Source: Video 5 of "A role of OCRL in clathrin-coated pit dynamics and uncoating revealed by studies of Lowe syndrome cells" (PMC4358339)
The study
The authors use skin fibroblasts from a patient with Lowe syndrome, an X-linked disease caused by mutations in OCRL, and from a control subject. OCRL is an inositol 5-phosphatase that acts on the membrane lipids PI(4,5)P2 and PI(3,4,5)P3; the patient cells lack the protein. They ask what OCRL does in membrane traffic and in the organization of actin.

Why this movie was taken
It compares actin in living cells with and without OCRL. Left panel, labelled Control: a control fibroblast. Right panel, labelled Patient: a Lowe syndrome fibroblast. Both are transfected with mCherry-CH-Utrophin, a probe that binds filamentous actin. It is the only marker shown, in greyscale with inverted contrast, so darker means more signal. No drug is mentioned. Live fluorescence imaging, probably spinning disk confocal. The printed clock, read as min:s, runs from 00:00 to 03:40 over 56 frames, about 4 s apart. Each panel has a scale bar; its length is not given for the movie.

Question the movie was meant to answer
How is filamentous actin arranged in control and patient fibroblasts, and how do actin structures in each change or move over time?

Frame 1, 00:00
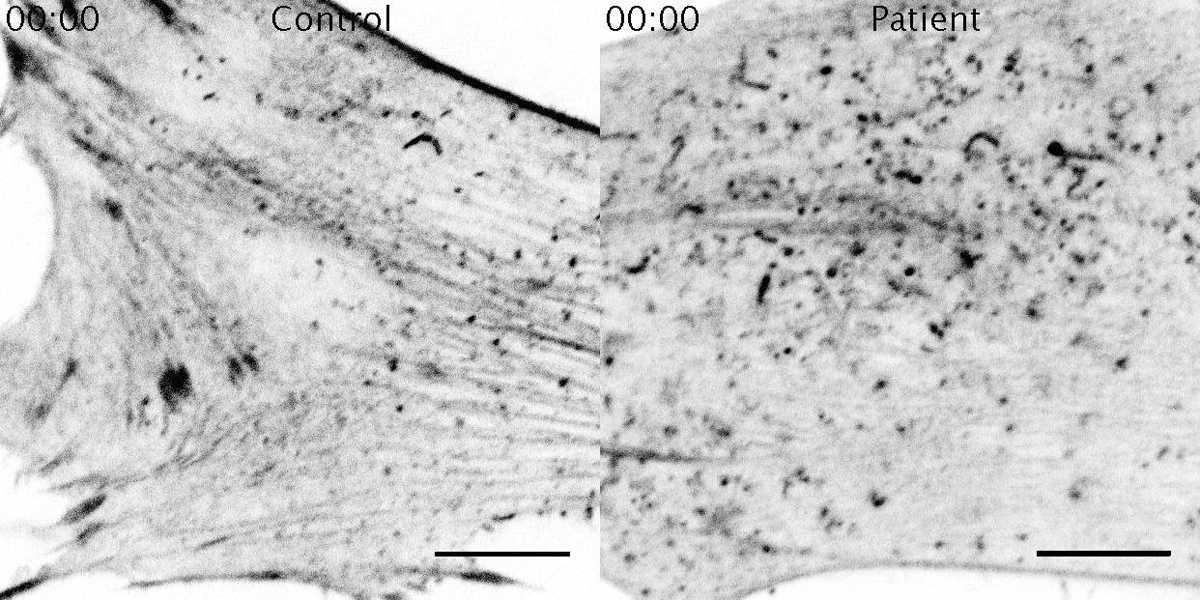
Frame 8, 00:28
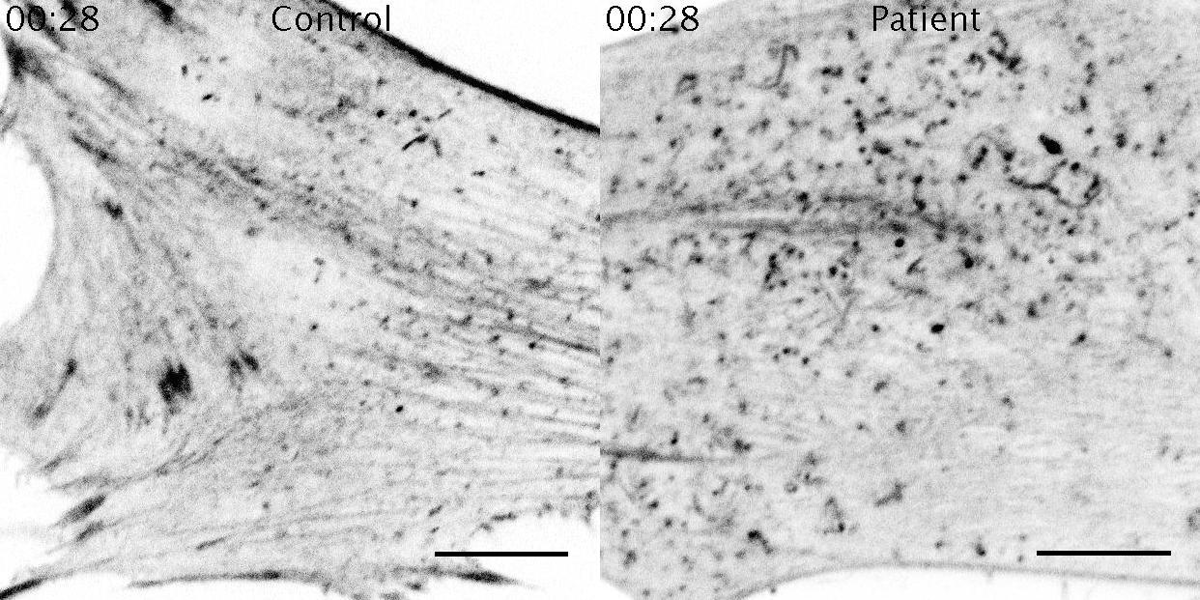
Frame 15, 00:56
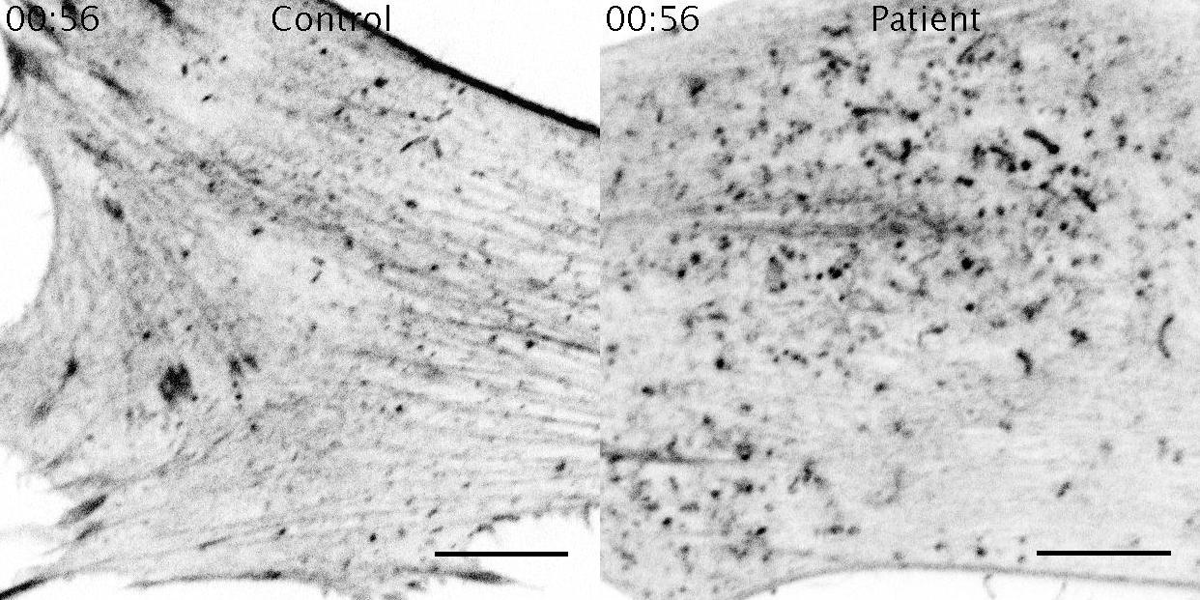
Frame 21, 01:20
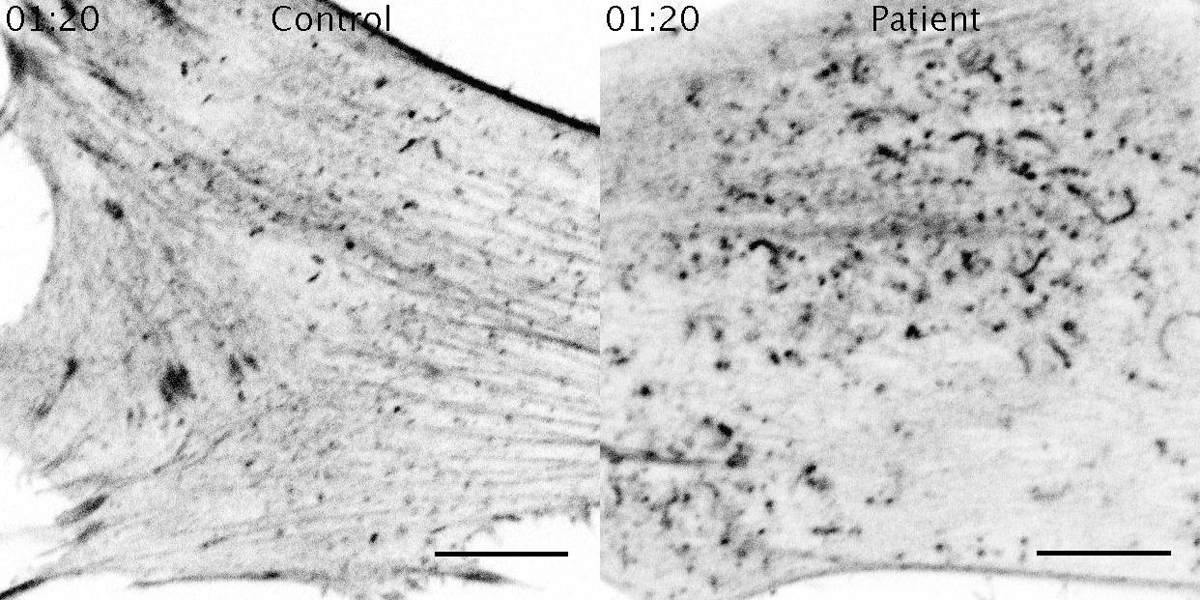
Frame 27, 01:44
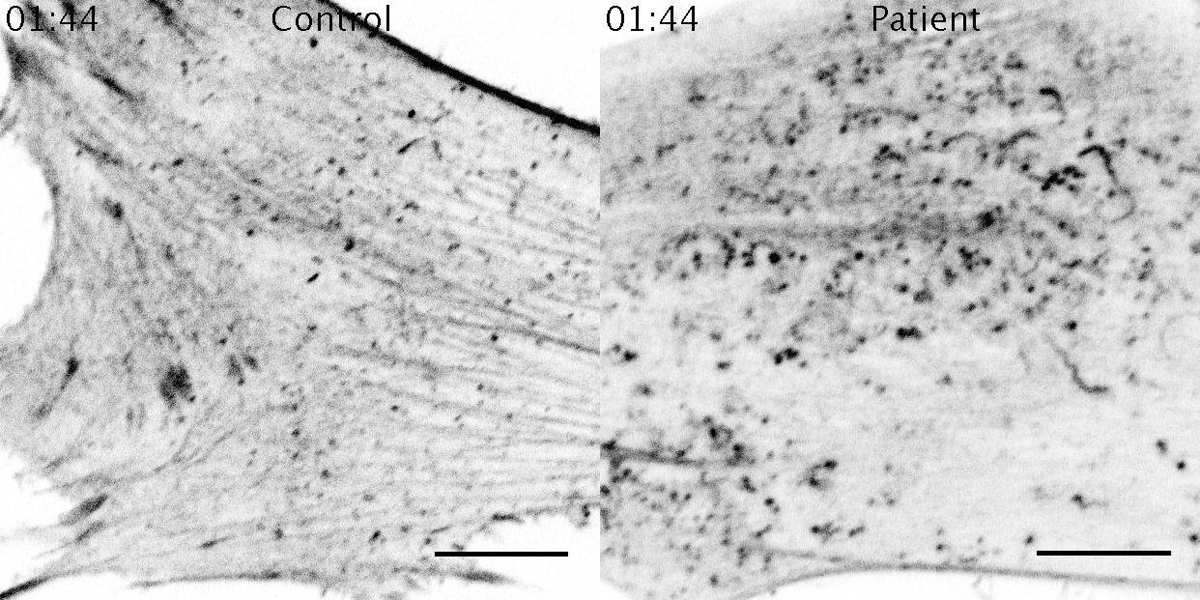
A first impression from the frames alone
Abundant, continually renewed actin comets in the OCRL-deficient cell, almost none in the control. Patient foci launch rods that extend at a dense front, bend and dissolve from the rear within seconds to tens of seconds, and new ones still appear at 03:40. Control puncta fluctuate without comparable travel. OCRL removes PI(4,5)P2, a lipid that promotes N-WASP and Arp2/3 activity, so comets would be expected if endocytic membranes keep that lipid after leaving the surface. Lipid, membrane and nucleators are not labelled, and there is one cell per condition.

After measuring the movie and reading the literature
Actin comets fill cells lacking OCRL
In the one patient cell filmed, short actin rods keep growing at one end and fading at the other, while the one control cell shows mostly fixed dots and a few rods that do not travel; the source paper reports this result.

What this movie cannot test comes first. It labels only F-actin, in one patient cell and one control cell, so it shows neither the cause nor the lipid, the nucleators or the vesicle.

What it does show is clear. Intensity and position are stable, and the printed bars match in pixels. One patient comet can be followed point by point: fixed places along its curved path brighten in order at frames 2, 5, 8 and 9, then each fades to about half in 12-20 s. Actin is built at the front and lost behind.

The patient cell as a whole behaves the same way. Counting new actin that extends an existing object gave 353 large events in the patient cell and none in the control. One comet can give several events. The exact zero depends on the cutoff. With smaller events the counts are 869 and 17, and because patient foci are brighter I also scaled the control up 1.5-fold, giving 63 and 4 events; the contrast shrinks but stays large. Played backwards, the patient cell gives 4 large events in place of 353, so actin appears fast and disappears slowly. Events occur in every sixth of the movie, fewer in the last, and comets still advance in frames 50-56.

Two results went the other way. A tracker looking for long straight runs found only 2 in the patient; it cannot follow bending comets, so I set it aside. And the control is not free of rods: rod-shaped objects differ only about twofold, and one bright bent rod stays in place and fades. The contrast is in growth and renewal.

The paper supplies the mechanism. Its legend for this movie says comets rocket through patient cytosol. Arp2/3 inhibition removes them reversibly, and wild-type but not catalytically dead OCRL suppresses them. Clathrin, SNX9 and AP-2 mark most tips, SNX9/SNX18 knockdown reduces comets, and depleting surface PI(4,5)P2 lowers their number; my foci count in Video 8 follows, 86.5 to 26.8 to 74.2. The weak link is that the PI(4,5)P2 probe marks tips only occasionally.

Four other movies, all of patient cells, show abundant foci with some comet-like shapes. The nearest later paper found comets in OCRL-knockout RPE-1 cells and not in matched controls, with rescue. Nothing essential is left as new, so interest is low.

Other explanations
1. Difference in expression, spreading, focal plane or patient background rather than OCRL. For: 1 cell each; patient foci are brighter; control has more fibres; control focus measure falls slightly. Against: contrast survives brightness scaling, Fig. 5A-B and supplement stills, wild-type but not D523G rescue. About 0.07.
2. PI(4,5)P2 made on endosomes rather than carried from the surface. Against: tips mostly lack Rab5 and FYVE, comets fall on surface depletion. About 0.1 as main source.
3. PI(3)P acting with PI(4,5)P2 to recruit SNX9 (PMC5674896): adds to the main explanation; the source's lack of FYVE at tips sits uneasily with it.
4. Larger macropinosome-like vesicles drive a small subset, as the paper allows.
5. Sliding of stress-fibre pieces. Against: ordered brightening with decay in place and 353 v 4 forward/reversed asymmetry. Below 0.02.
6. Drift or focus artefact as the source of comets: excluded.

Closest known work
PMC4358339 (source, opened): same movie, observation and mechanism; nothing essential is left as new.
PMC5674896 (opened by passages): OCRL-knockout RPE-1 cells show motile comets not observed in matched controls, quantified in 24 cell regions per condition, abolished by OCRL re-expression. Differs in cell type, probe and the added PI(3)P/INPP4A/SNX9 step. I did not see whether counts were blind.
PMC7550850 (opened by passage): cites comets in OCRL-deficient fibroblasts and RPE cells; PI3K inhibitors.
PMC3236215 (opened by passages): comets from Listeria or PIP5K, no OCRL.
Earlier Lowe reports (Suchy and Nussbaum 2002; Vicinanza 2011 and others) are known only through citations in the source.

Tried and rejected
Peak tracking found only 2 long straight runs in 787 patient tracks and 0 in 359 control tracks; it misses bending comets plain by eye, so it failed its positive case and was not used. The exact zero in the control depends on the 80-px cut and on brightness: looser cuts and gain scaling give a few events. First sampling points on the arc were misplaced and corrected. The bright control rod was examined as a possible comet and showed no front advance.

